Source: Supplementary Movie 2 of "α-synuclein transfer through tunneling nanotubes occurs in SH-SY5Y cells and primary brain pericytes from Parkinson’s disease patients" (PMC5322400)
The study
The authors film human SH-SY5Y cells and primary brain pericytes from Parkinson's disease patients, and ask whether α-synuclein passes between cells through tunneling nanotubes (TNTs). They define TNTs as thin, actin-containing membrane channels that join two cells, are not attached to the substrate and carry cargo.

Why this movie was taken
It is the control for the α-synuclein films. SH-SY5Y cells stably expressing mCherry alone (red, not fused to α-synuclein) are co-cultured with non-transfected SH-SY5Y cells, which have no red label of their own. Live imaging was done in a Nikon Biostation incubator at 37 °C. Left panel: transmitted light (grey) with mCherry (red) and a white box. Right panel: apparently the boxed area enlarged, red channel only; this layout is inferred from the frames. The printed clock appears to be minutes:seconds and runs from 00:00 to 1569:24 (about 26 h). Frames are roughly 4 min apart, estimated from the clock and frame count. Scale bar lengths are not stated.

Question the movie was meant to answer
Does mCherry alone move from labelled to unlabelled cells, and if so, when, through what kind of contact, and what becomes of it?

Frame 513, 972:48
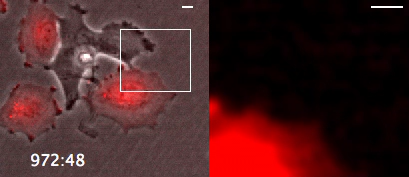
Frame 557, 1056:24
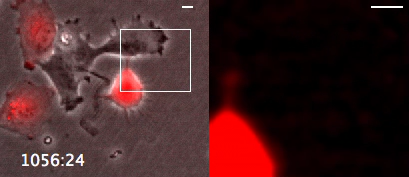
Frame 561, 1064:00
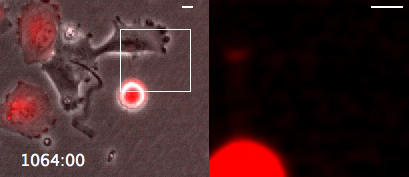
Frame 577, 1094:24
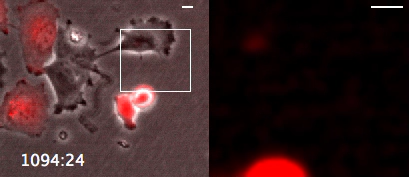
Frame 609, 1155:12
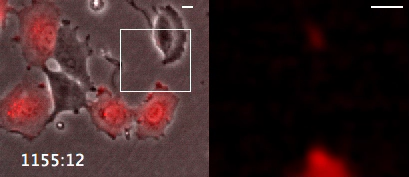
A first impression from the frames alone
The bridge fades, reappears as a beaded line during division, and the recipient's spot brightens as it vanishes. Seen: at 1056:24 the bridge has a small swelling near the recipient. It sinks close to the detection limit after 1064:00, shows as a beaded line around 1086:48 and a weaker trace at 1090:36, then is gone at 1094:24. The recipient's patch dims over that period and is brighter and rounder at 1094:24. Known: thin membrane tubes can pearl when tension or membrane supply changes, and dividing cells change cortical pressure. Inference: shape changes at cytokinesis may push cytoplasm into the tube or pearl it, and a severed tube could recoil into the recipient, so the final spot could be collapsed bridge rather than a vesicle carried along it. All these signals are faint, so focus and compression could mimic the fading and return.

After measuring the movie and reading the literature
Thin cell bridge fades, then returns at division
In one dividing cell, a thread of red protein joining it to its neighbour faded below detection, came back as the cell began to divide and then vanished, but the spot left in the neighbour was no brighter than before the fading, so it need not be made of collapsed thread.

This is one event, in one dividing cell, and its cause cannot be tested from these frames.

A red SH-SY5Y cell rounds up for mitosis and pulls away from an unlabelled neighbour, leaving a thin red bridge that ends in a bright patch at, then inside, the neighbour's edge. The first reader saw the bridge fade, come back as beads and vanish as the patch brightened, and suggested that the final spot might be collapsed bridge.

The fading and return are real. Mid-bridge signal falls from 24.8 grey levels to 2.0 over 23 minutes, jumps to 15.6 in the first frame where the donor has elongated, and is back to 2.2 two frames later. A line search that allows tilt agrees and stands far above the same search in empty background. Transmitted light shows a weak line at 573 and 575, gone at 577. A neighbouring red cell is steady in brightness and sharpness, so lamp and overall focus did not cause it.

The beads are not established. Roughness along the returned line is only slightly above background. One swelling near row 83 may be real.

The interpretation does not hold up. The patch held 11.9k units before the fade, 5.4k at its dimmest and 11.0k after the bridge vanished. It regains its old value, so no added bridge is needed. The reader's own test, the sum of bridge and patch, fails: 20.7k, down to 7.4k, up to 22.7k, then 13.5k and 10.1k. From 571 to 573 both parts brighten together; from 573 to 577 the bridge loses about 11.7k while the patch gains 2.6k. A cone at the donor end in 575 suggests that part of the bridge may have returned to the donor (inference).

A shared cause fits better. Either bridge and patch moved out of the focal plane and back, or the tube emptied and refilled as the donor changed shape. Neither is shown. Against plain defocus, the signals do not broaden as they dim, although the zoom clips faint haze to zero. A ruffle at the neighbour's edge, which might have tilted the attachment, outlasts the dim phase by one frame. A replacement tube is also possible, because the donor end shifts about 5 µm.

Movie 1 cannot test it: its clear division shows no bridge. The paper reports transfer through a bridge during this mitosis, and Fig. 2b shows a tube surviving division. No passage read and none of the six figures describes the fade and return. Tension-driven swelling of thin membrane tubes is known. This is a real but small addition to a reported event.

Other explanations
1. The severed tube recoiled into the recipient and made the final spot: about 8%. For: the spot is rounder and somewhat brighter after loss. Against: it only regains its old brightness; it gains 2.6k while the bridge loses about 11.7k; the sum falls from 22.7k to 13.5k; and half its recovery comes while the bridge is also brightening. A small contribution is not excluded. A donor cone at the bridge base in 575 suggests some material returned to the donor.
2. Pearling at cytokinesis: about 5-10%. For: one possible swelling near row 83. Against: roughness along the line is within about 1.5 SD of background.
3. Pressure or shape change at anaphase pushed cytosol into the tube and patch: about 20%; one of the mechanisms that could underlie the best explanation. For: timing, joint rise, tripled sum. Against: one event, 3.8 min sampling, and a height change could look the same.
4. Bridge and patch moved out of the focal plane and back: about 35%; also compatible with the best explanation. For: dim and recover together. Against: no widening, and the ruffle outlasts the dim phase by a frame.
5. A second tube replaced the first: about 15%. For: shifted base, two faint transmitted lines in 575. Against: the line meets the same patch.
6. Noise, compression or lamp flicker: under 5% for the return of the line, which is far above searched background with the control cell steady.

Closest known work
Nearest: PMC5322400 (opened, passages and all figures), the source. Same: this movie's transfer during mitosis, and a tube persisting from rounding to daughters (Fig. 2b). Left as new: the fade and return of the bridge at first elongation, and that the spot is no brighter after bridge loss than before the fade.
PMC9950420 (opened, passages): a sudden tension rise pearls membrane tubes and swellings form on retraction fibres. Differs: migrating cells and aspirated vesicles, no dividing donor or recipient.
PMC7018976 (opened, passages): model of beaded nanotubes. Differs: theory only.
PMC13193222 (opened, passages): DNA moves through nanotubes between cells, increased by mitotic errors. Differs: DNA cargo; no bridge intensity across anaphase in the passages read.
PMC7994562 (abstract only): midbody remnants engulfed by non-sister cells. Differs: here the spot exists before cytokinesis.

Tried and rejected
Column-only bridge profiles could miss a tilted tube, so the search was repeated over straight lines at all tilts; the faded frames stayed low. Whole-field focus or lamp change rejected using the neighbouring red cell. The patch's change as ordinary spot fluctuation rejected: 5.4-8.0k at 563-571 is below the free spot's 5th percentile. My first draft said the recipient ruffle had gone by 573; counting dark pixels showed it only partly reduced then, so that support for a height change was weakened. A local recipient sharpness measure fell smoothly from 32 to 27 with no dip, but the white box line crosses that region, so it decides nothing. First automatic patch tracking lost the spot near other objects and was redone with the donor masked. Values from a check after frame 581 were off target and are not used.

